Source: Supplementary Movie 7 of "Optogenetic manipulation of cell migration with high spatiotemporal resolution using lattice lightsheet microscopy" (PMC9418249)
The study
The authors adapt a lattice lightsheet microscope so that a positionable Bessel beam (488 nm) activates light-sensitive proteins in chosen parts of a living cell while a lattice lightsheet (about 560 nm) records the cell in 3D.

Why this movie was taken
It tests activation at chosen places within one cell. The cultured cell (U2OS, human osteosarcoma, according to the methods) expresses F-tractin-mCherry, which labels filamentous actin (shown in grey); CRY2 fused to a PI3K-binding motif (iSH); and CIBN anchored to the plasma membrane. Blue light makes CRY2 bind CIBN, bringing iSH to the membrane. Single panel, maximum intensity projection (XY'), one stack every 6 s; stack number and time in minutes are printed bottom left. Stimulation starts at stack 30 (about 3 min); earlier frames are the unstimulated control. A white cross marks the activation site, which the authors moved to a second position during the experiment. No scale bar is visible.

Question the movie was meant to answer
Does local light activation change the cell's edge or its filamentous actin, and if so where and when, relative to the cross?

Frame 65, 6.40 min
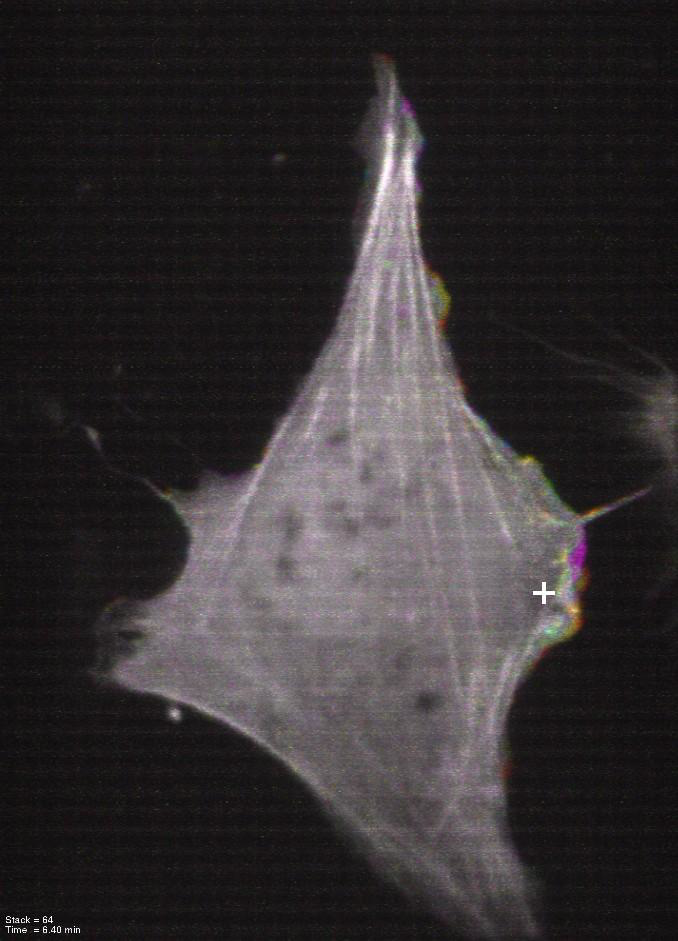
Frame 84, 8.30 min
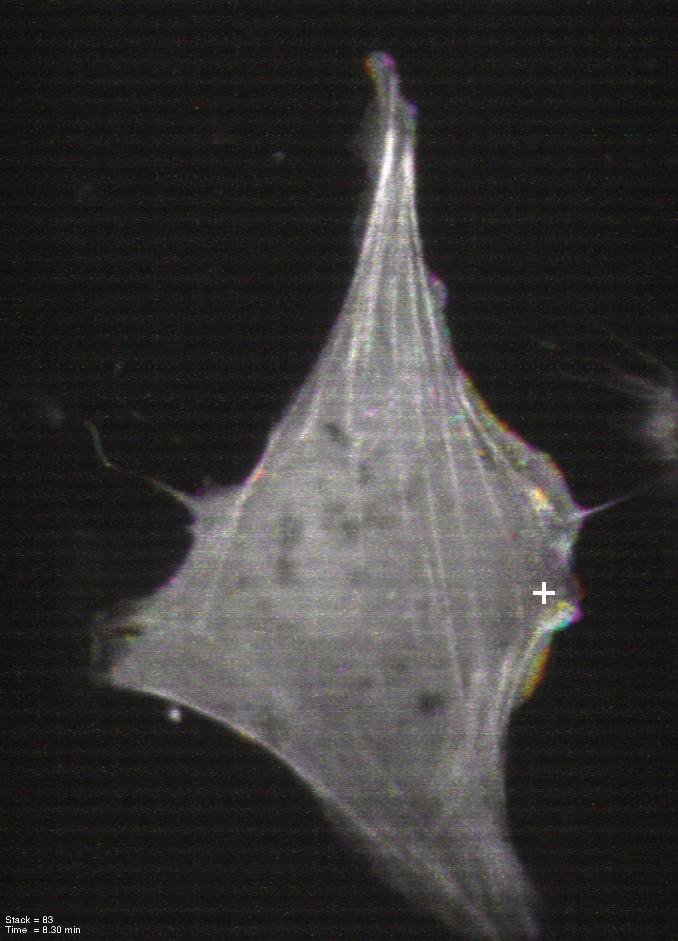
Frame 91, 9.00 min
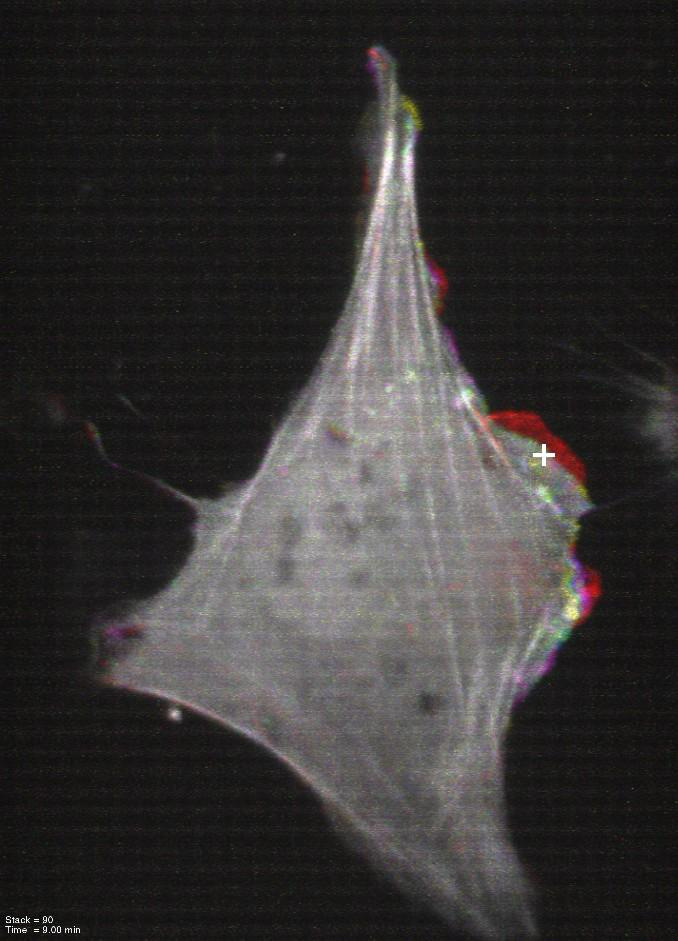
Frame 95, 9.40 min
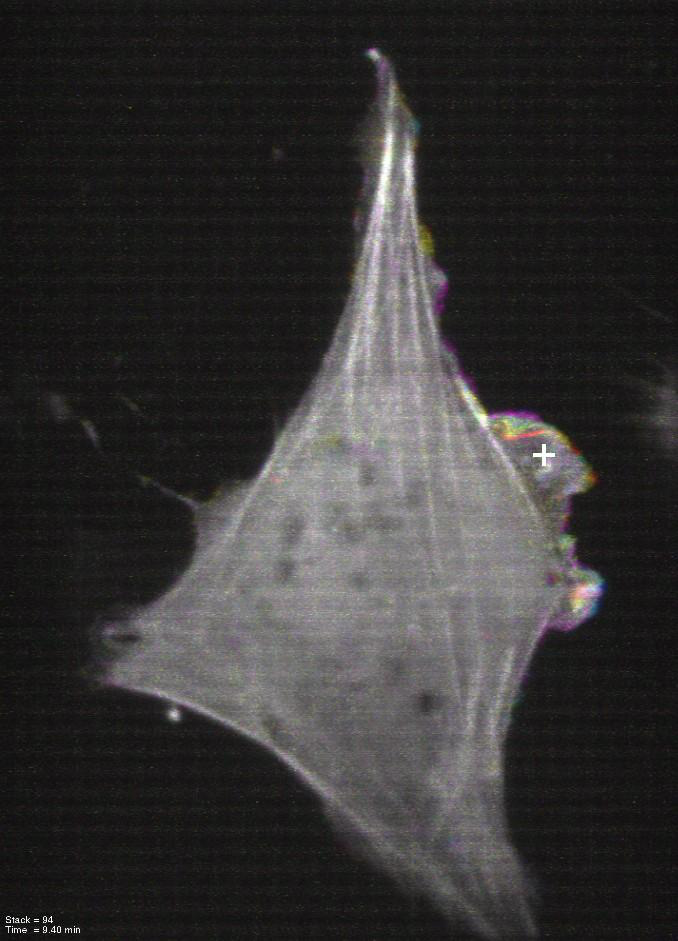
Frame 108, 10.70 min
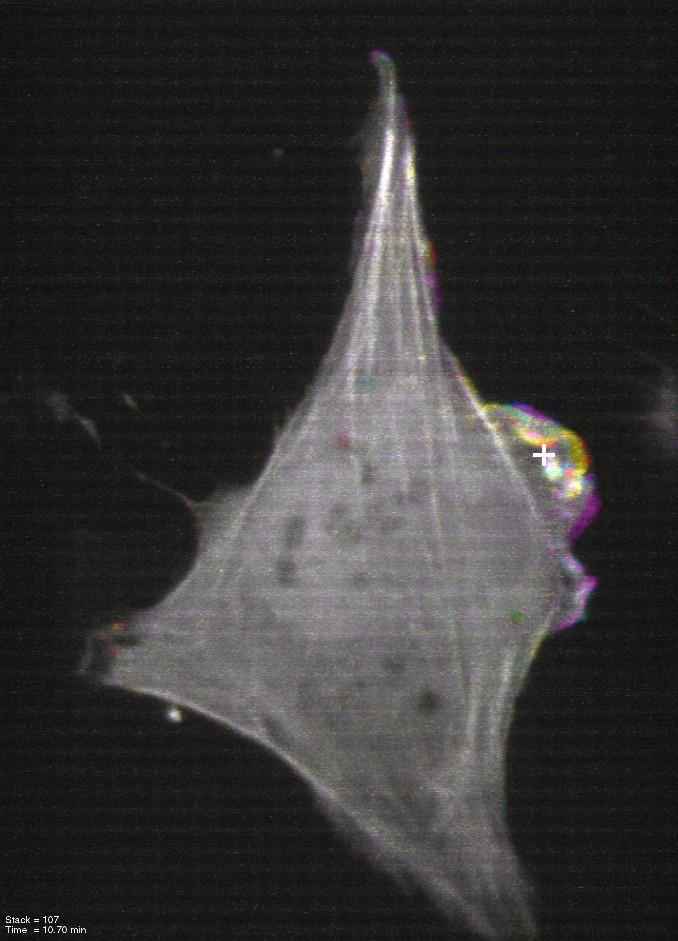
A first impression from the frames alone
The edge nearest the beam collapses while its shoulders advance. Seen: with the cross fixed, the F-tractin-rich lobe beside it condenses at about 7.1 to 7.5 min, and the edge there is thin and indented by 8.0 to 8.2. Meanwhile the flank on the thread's arm side fills out, and a fringe grows on the concave flank. The nearest edge restarts at about 8.3. If PI3K drive peaks at the beam, protrusion should be strongest there. Inference: strong or long drive may induce local inhibition (Rac GAPs, lipid phosphatases, depleted actin or PIP2), leaving an active ring around a refractory centre. A simple ruffle collapse would look similar.

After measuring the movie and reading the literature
Edge beside beam dips briefly as neighbours advance
In one cell, the edge beside a lit spot once lost about a third of its new outward growth and regrew within a minute while the edge on both sides advanced; a similar dip came back at that place after the light had moved, so ordinary ruffle turnover fits better than a dead zone made by the beam.

The deciding tests, PIP3 and Rac reporters, a dose series and more cells, cannot be run here. What follows is one event in one cell, seen through F-actin and edge position only.

Light recruits a PI3K-binding motif and the edge throws out an actin-rich lobe. Does the edge nearest the beam later shut down while its shoulders advance? A dip does occur. Using the newest colour channel only, the near edge falls from 31.6 to 21.4 px beyond its pre-light position between frames 71 and 83 and is back at 27-29 px by 86-89. A bright ruffle on the thread side forms and disperses. Upper and lower flanks gain about 18 and 16 px. It holds across thresholds and reference contours, and the same search finds nothing before light.

But 'collapse' overstates it. Two thirds of the gain remains, the loss is deepest 40-60 px towards the thread, the upper flank was already advancing, and the lower fringe soon disappears. The thread-side segment itself had not regrown by frame 89.

Is the beam the cause? Three events of this type occur in the first light period: one marginal at frame 37, one at 58-64 nearer the thread, and the reported one. After the beam moved, an equally deep event appeared at the old site (start 111-119). Contours drawn during stimulation give no event at the second site; the pre-light contour gives a marginal one 40-50 px from it and two on the thread side. These points favour ruffle turnover over a beam-made refractory centre. Against that reading, events cluster on the site-1 side, and leftover recruitment or inhibitor there could explain the later one. Mean displacement is a plateau around the beam, which does not discriminate. Movie 6, with the same PI3K pair, shows no event on either of two edges, though one edge stalled; its first activation is too short and its beam shape too different to be a fair test.

The best reading, at about 70%, is that the lobe extends, folds into a bright ruffle, disperses and re-extends while neighbouring edge is recruited at its own times. Fold-back and spread are inferred. The paper reports inward-moving ruffles and moving the beam to new membrane, but Figs 4a and S8 do not plot frames 72-88. Extension followed by curling under continued local light is in print for PA-Rac1 (PMC4029798), and the proposed local Rac inhibition under opto-PI3K is in print for HL-60 cells (PMC10553818). What is left is a single new instance in a U2OS cell.

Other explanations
1. Beam-made local inhibition, refractory centre in an active ring. About 12%. For: sustained stimulus, dip beside the cross with both flanks up, clustering on the site-1 side, and local Rac inhibition under opto-PI3K in HL-60 cells (PMC10553818). Against: off-centre, not sustained, equally deep dip with beam elsewhere, nothing robust at site 2. Test needed: reporters and dose; cannot be run.
2. Excitable wave with refractory wake. About 10%. For: progressive recruitment of the upper flank, frames 40-90. Against: near edge stays extended and active behind it. Wave speed not measured.
3. Thread or shape restraint at arc about -80. About 5%, untested; fits the off-centre position.
4. Lobe lifting out of plane in the projection. Part of the best explanation; no side-view data for frames 72-88.
5. Display or acquisition artefact. Below 3%: no drift, stable over thresholds, no pre-light events. Abrupt one-stack jumps at frames 31 and 91 suggest unrecorded time there, outside the window.

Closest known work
Nearest to the proposed mechanism: PMC10553818 (opened). Opto-PI3K in HL-60 cells; with latrunculin, PIP3 stays up but Rac is transient, a local inhibitor recovers with a 90 s half-time, and Rac rises at the sides of a front but not its centre. Same: PI3K input, centre weaker than sides. Differs: sensors, many cells, neutrophil-like.
Nearest to the behaviour: PMC4029798 (opened at passages). Local PA-Rac1 in PC-3 cells; lamellipodium extends, reaches its maximum at 5-6 min, then curls up and ruffles while light continues. Differs: Rac1 input; flanks not analysed in the passages read.
PMC8042924 (opened at passages): PA-Rac1 ruffles by lattice lightsheet collapse to bright compact structures and unfurl again; collapse follows light-off.
PMC3737352 (opened at passages): iSH photoswitch in neurons gives dynamic actin structures.
PMC12874148 and PMC5902610: abstracts only.
Left as new: only that such a dip, with both flanks advancing, is seen once under point PI3K recruitment in a U2OS cell.

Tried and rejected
Colours as biology: lagged stacks. Row-wise edges: blurred on the oblique flank, replaced by contour normals. Micrometre scale: 0.12-0.17 um/px by ratio, 0.31 or more by difference, so dropped. 'Lit edge is the most displaced': withdrawn, it is a plateau. 'No hits at site 2' from a check: that search did not reach beyond arc -160 and used the old contour, so it was rerun with two stimulation-period contours and a pre-light control; 0 site-2 events with those, one marginal event with the old contour. Movie 6 search: no events, but it has no positive control in that movie. All searches describe one cell and are not significance tests; overlapping windows are grouped into events.

